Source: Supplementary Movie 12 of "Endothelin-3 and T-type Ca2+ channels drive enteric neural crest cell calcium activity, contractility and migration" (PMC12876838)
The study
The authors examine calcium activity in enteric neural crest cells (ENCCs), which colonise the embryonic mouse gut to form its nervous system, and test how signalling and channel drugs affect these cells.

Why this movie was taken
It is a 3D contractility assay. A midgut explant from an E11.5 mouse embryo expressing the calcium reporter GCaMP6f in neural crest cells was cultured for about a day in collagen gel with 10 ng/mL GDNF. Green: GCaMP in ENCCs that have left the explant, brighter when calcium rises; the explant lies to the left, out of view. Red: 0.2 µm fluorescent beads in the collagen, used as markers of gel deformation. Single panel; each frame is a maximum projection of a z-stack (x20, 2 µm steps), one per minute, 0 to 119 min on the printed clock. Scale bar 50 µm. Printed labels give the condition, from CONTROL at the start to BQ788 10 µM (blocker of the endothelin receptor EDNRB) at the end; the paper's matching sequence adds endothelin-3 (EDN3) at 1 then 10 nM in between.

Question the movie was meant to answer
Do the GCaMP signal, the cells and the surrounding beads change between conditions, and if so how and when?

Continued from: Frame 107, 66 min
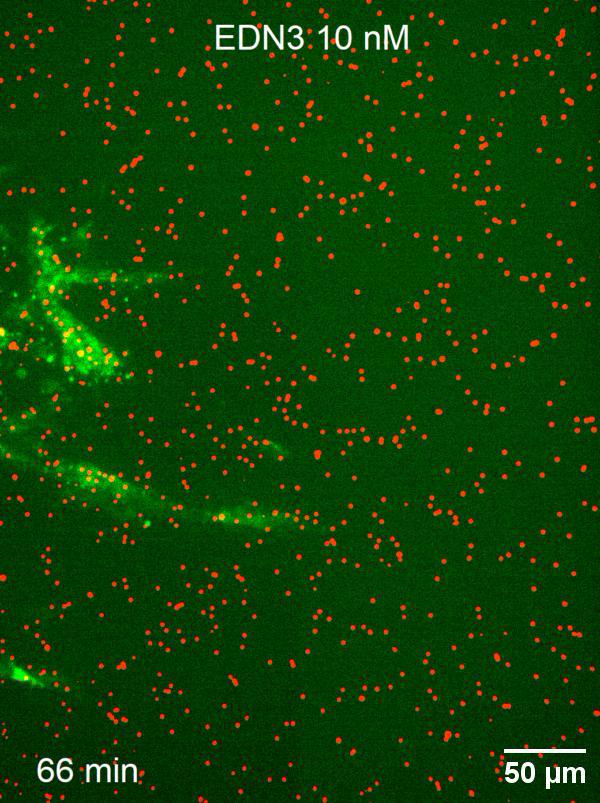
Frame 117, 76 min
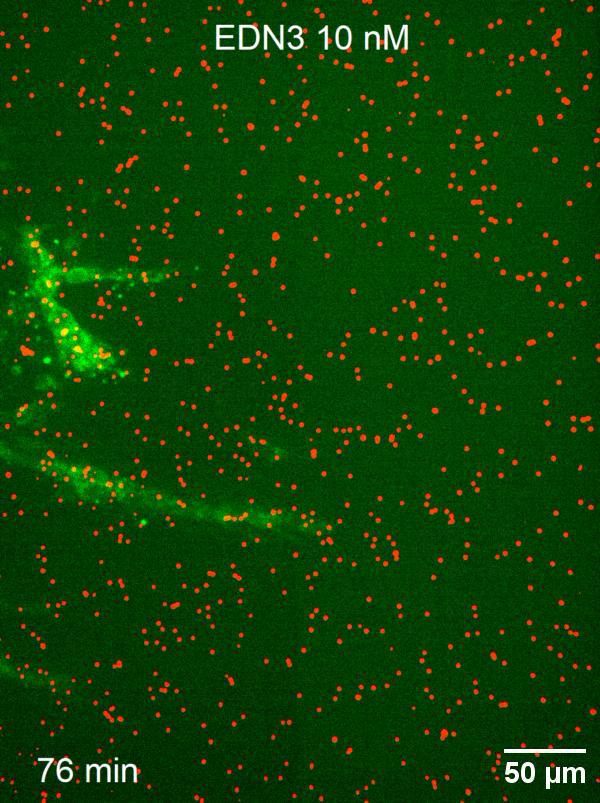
The crest cells mount no sustained shared calcium response to 10 nM EDN3 over these ten minutes and instead fire locally. At 67 min the small cell strung out beside the pair's upper cell flashes along its whole process as the chain's outer body brightens. A forked process beside the inner body flashes at 68 min. GCaMP then rises at the junction between the inner and outer bodies at 69 min and about 30 µm farther out, in the rear of the outer body, at 71 min, and the edge strand flashes at 74 min. The outward order in the chain could be handover between cells, but it is far slower than typical regenerative calcium waves, so separate transients are equally likely. With ligand presumably present, this quiet fits EDNRB calcium signalling still desensitised by the first dose, though ligand loss or depleted stores could also explain it.

The gel nevertheless tightens again. Beads near and far move about 2.3–2.6 µm toward the explant, roughly 0.25 µm per minute against under 0.1 before the second dose, and the sides of the field close in by a further 0.4 µm. EDN3 therefore probably raises contraction without a matching calcium rise in these cells, perhaps through Rho kinase: in hepatic stellate cells endothelin-1 still drives a Rho-kinase-dependent pull in calcium-free medium (PMC8330899). The outer body's front creeps about 10 µm outward despite the inward pull.

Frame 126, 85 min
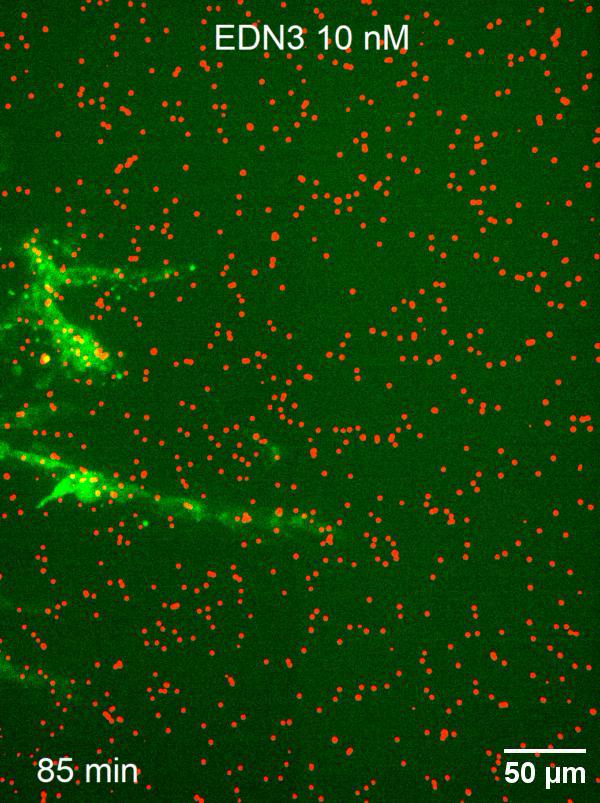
The crest cells still show no outgrowth-wide calcium response to 10 nM EDN3; instead, calcium rises in one part at a time. At 77 min the outer part of the small cell strung out beside the pair flashes alone. A segment about 35 µm long at the junction of the chain's inner and outer bodies flares at 82 min and is back to a dim level by 84 min. At 85 min GCaMP surges in the inner body, sharply outlining it and a process pointing back toward the explant, and rises in the explant-side chain. The outer body, pair and isolated cell change little. These abrupt boundaries suggest that the chain holds several overlapping cells, each probably releasing its own calcium.

Here the junction fires before the inner body, which weakens the earlier idea of outward handover. The continued firing also argues against fully depleted stores, leaving EDNRB desensitisation or ligand loss more plausible.

The gel stops tightening but does not relax. Beads creep about 0.3 µm closer to the explant by 80 min and then hold, some 7 µm from where they started, and neither chain flare moves them. The tension is now steady, so it depends on something longer-lived than single transients.

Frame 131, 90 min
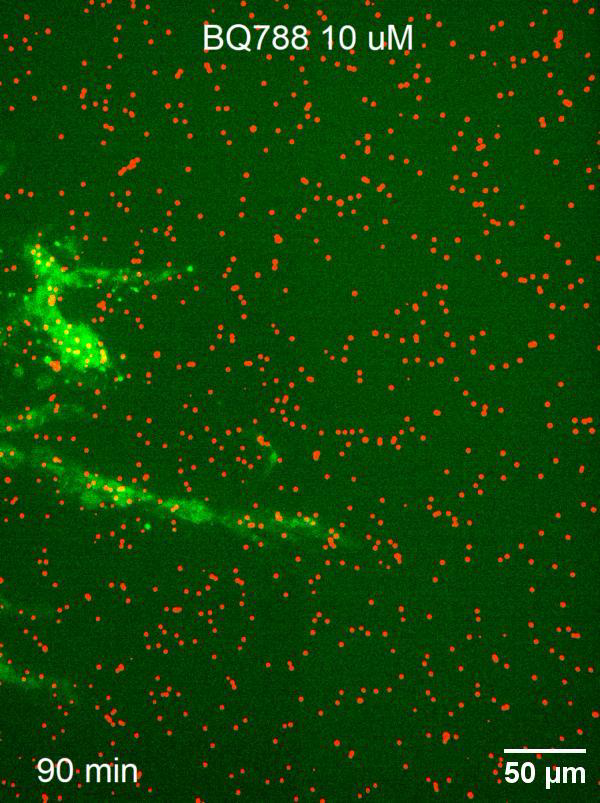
The crest cells keep signalling as EDNRB blockade begins, so BQ788 does not silence them at once. The inner body's flare and its backward-pointing process fade to near invisibility by 86 min, almost certainly because calcium fell, since a process that long would hardly retract in a minute. After two quiet minutes, the strand farther along the explant edge flares intensely in the first BQ788 frame, 89 min, and is dim at 90 min, when the pair's lower cell, the chain and, faintly, the isolated cell brighten modestly.

If the blocker has reached its receptors, these transients do not need EDNRB signalling, consistent with activity before EDN3; incomplete diffusion through collagen remains possible. The 90 min rise is weaker than at 40 min and could reflect handling or coincidence.

The beads hold until 89 min. At 90 min the whole field jumps about 1.4 µm away from the explant and about as far sideways, near and far alike, much like the uniform jumps when each EDN3 dose went in, so most of it is probably handling. Beneath it, though, the two sides of the field spread apart by about 0.4 µm, reversing the earlier squeeze, so the gel has probably begun to relax.

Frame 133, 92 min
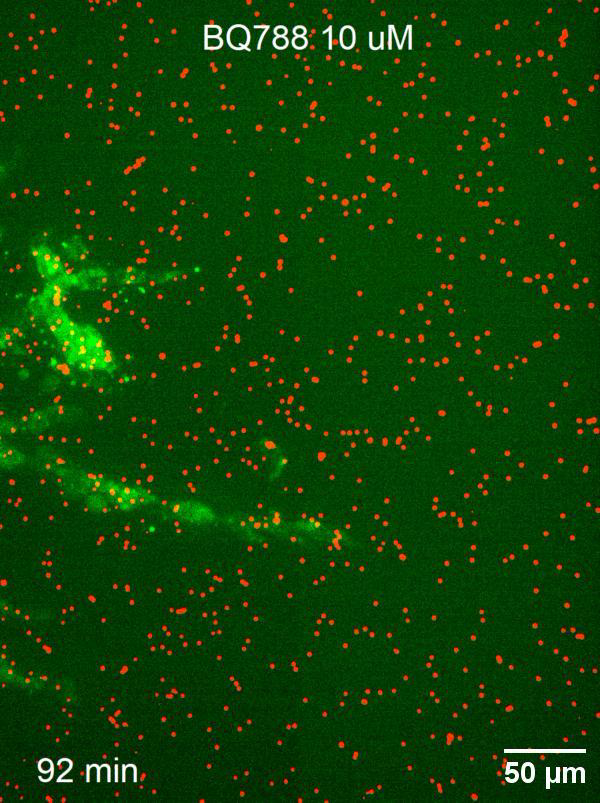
The gel lets go soon after BQ788 arrives. In two minutes beads move about 3 µm farther from the explant, as much in distant cell-free gel as near the cells, just as the earlier pull was field-wide. The two sides of the field spread apart by about 1.2 µm, undoing squeeze that EDN3 built up. Stage movement cannot spread the field, so contractile tension is being released, as expected if it needed continuing EDNRB signalling. Over half of the 7 µm pull is gone by 92 min, part of it through the handling jolt at 90 min. One bead beside the isolated cell moves a few micrometres more than its neighbours, toward that cell, perhaps drawn in by its process; local traction may continue despite the blocker.

The crest cells stay active but quiet down, and nothing in their calcium signal suggests abrupt silencing. The modest rise seen at 90 min fades gradually in the chain and in the short strand above it, while the pair's lower cell stays bright and the isolated cell remains dim but visible. A small patch at the explant edge behind the pair brightens by 91 min and persists, probably a local transient, although field movement could have brought some of it into view. The gel thus relaxes without a matching drop in calcium.

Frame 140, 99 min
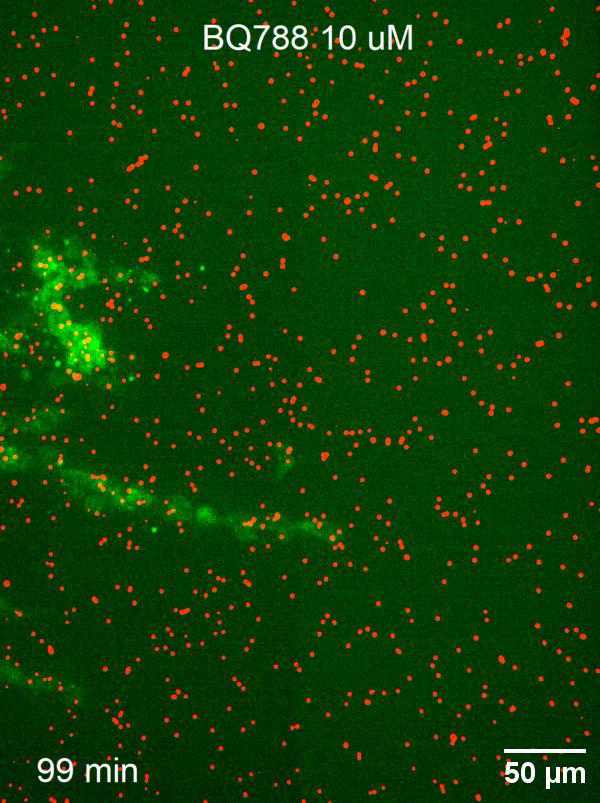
The crest cells are pulling in and compacting under BQ788 while the gel finishes relaxing and calcium stays low and scattered. The small cell strung out beside the pair's upper cell becomes beaded, thins toward its neighbour and loses the outer 20–25 µm of its process. A bright speck at its former tip stays in the gel, perhaps a retraction remnant, although dimming may exaggerate the loss. The pair's lower cell draws its wedge-shaped front back by roughly 5 µm, and the body at the chain's junction becomes more compact. The pair's upper cell fires one brief transient at 97 min, so signalling persists.

Beads near and far move another 1.7 µm away from the explant and the sides of the field spread by a further 1.2 µm. The gel is now back close to its shape at the end of control, so most of the deformation was elastic and was being held actively. The exception is a bead cluster touching the isolated cell, which moves about 10 µm along it, so this cell still pulls locally.

Losing EDNRB input might weaken adhesion or protrusion; enteric crest cells in whole gut also round up under BQ788, and EDN3 strengthens their adhesion in culture (PMC5131347). Declining health after long imaging could look similar.

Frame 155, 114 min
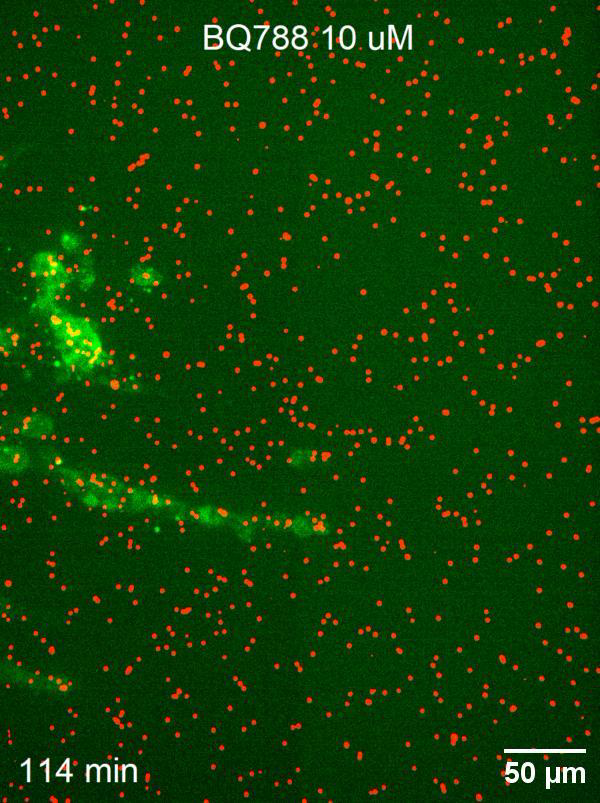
The crest cells are giving up their stretched, crawling shapes and rounding up under BQ788, now across much of the outgrowth. The small cell strung out beside the pair loses its link by 102 min and condenses into a ball about 15 µm wide, so the remainder seen at 99 min included a cell body. Cells at the explant edge become round, the chain looks like a string of separate bodies, and its tip draws back by roughly 5–8 µm. The isolated cell becomes a compact oval while shifting about 10 µm outward. Calcium transients are sparse but not weak: a small cell beside the pair brightens at 104 min, and one body in the chain fires a strong, one-frame transient at 113 min. These cells can still load and release calcium, which argues against simple cell death.

Such rounding probably means adhesions and protrusions are failing while the cortex still contracts. EDNRB loss could contribute, but blocker toxicity or light damage could too, and there is no untreated late control.

Most beads, near and far, move by only about 0.6 µm, and the sides of the field barely spread further; only beads on or touching cells move more. The gel has already recoiled to its end-of-control shape, so the cells' later detachment finds little tension left to release.

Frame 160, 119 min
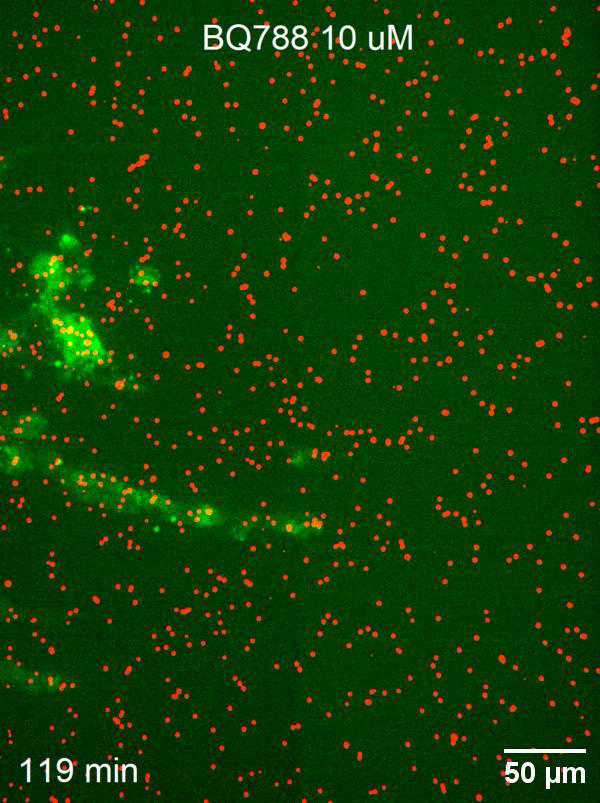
The crest cells end the experiment rounded and nearly quiet: over these five minutes under BQ788, no cell fires a clear transient. The pair's lower cell stays bright without flaring, so it probably contains more reporter or holds calcium steadily higher. The chain remains a row of compact bodies, and its tip creeps back by only a few micrometres at most, so the main collapse has slowed.

Beads touching the pair and chain still shift by a few micrometres, suggesting that rounded cells keep moving their surfaces or tugging nearby fibres. Distant beads stay almost still, because the gel had already relaxed.

Across the movie, the clearest calcium change is the shared rise at 40 min under 1 nM EDN3; the 10 nM dose brought no comparable one. The gel changes more than calcium does. It tightened from 40 min, tightened again after 10 nM, held until BQ788, then relaxed within about ten minutes to its end-of-control shape. Rounding follows BQ788, but this recording cannot separate EDNRB loss from toxicity or light damage.

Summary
Enteric neural crest cells crawl through collagen by gripping fibres and pulling with actomyosin; EDN3, through EDNRB, can raise calcium and increase that pull. In control (0–38 min), cells fired brief transients, mostly locally, with small one-frame shared rises at 9, 25, 28 and 31 min, and the gel barely deformed. One minute after the 1 nM EDN3 label appeared, at 40 min, GCaMP rose across the outgrowth, including the isolated cell, then declined over several minutes. The 10 nM dose (from 65 min) brought only a short, partial rise, then scattered firing.

The gel follows a clearer course. The whole bead field jumps by about 0.8–2 µm at 39, 65 and 90 min, probably from adding solutions. From 40 min, separately, beads move toward the explant and the two sides of the field converge on its middle, which rigid drift cannot produce. Beads sit 3–4 µm closer to the explant at 49 min than at 0, and about 7 µm closer at 80–89 min. Under BQ788 (from 89 min) more than half of this is undone by 92 min, and most beads are within about 1 µm of their starting positions by 99 min. Cells begin to bead and retract from about 93 min, are round by 114 min and nearly quiet by 119 min.

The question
The movie answers it largely for the beads. Convergence of the field is about 0.6 µm at the end of control, 3 µm at 61 min, 3.7 µm at 76–89 min and back to 0.6 µm at 114 min. The pull is fastest at 40–41 min (about 1 µm per minute), slows to under 0.1, speeds up to about 0.25 after 10 nM, then holds. This supports tightening under both EDN3 doses and active, mostly elastic tension that BQ788 releases; handling may account for 1–2 µm of the release. GCaMP shows one clear collective rise, at 40 min, and little at 10 nM; BQ788 does not silence cells immediately, and one chain cell still fires strongly at 113 min. Cells lengthen before 85 min and round by 114 min; rounding under BQ788 is also known in whole gut (PMC5131347). One explant, cumulative drugs and no vehicle or untreated late control leave toxicity, light damage or time as alternative causes of the shape change.

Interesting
Tension outlasts calcium. The shared rise lasts minutes, yet the gel stays pulled for nearly 50 minutes and tightens further under 10 nM despite the weak calcium response. EDNRB may also sustain myosin through Rho and ROCK while its calcium response desensitises; in hepatic stellate cells on beaded collagen, sustained endothelin-1 contraction without calcium entry needs Rho kinase, though mainly through the other receptor, ETA (PMC8330899). Fairly sure of the mismatch, unsure of the cause; test with ROCK inhibitors, calcium chelation and 10 nM given first.

The main pull probably comes from outside the view. Beads at the far edge move about 90% as much as those near the visible cells, with sideways convergence, as if pulled toward the explant. Many crest cells or gut mesenchyme could contribute. Moderately sure; test with wider imaging, and with crest cells alone or crest-free explants.

The chain's tip barely moves in control, advances roughly 50 µm between 30 and 85 min, though some of that only became visible as calcium rose, then draws back about 20 µm under BQ788. EDNRB signalling might support adhesion or protrusion as well as contraction. Low confidence; test with vehicle, BQ788 alone, washout and viability dye.

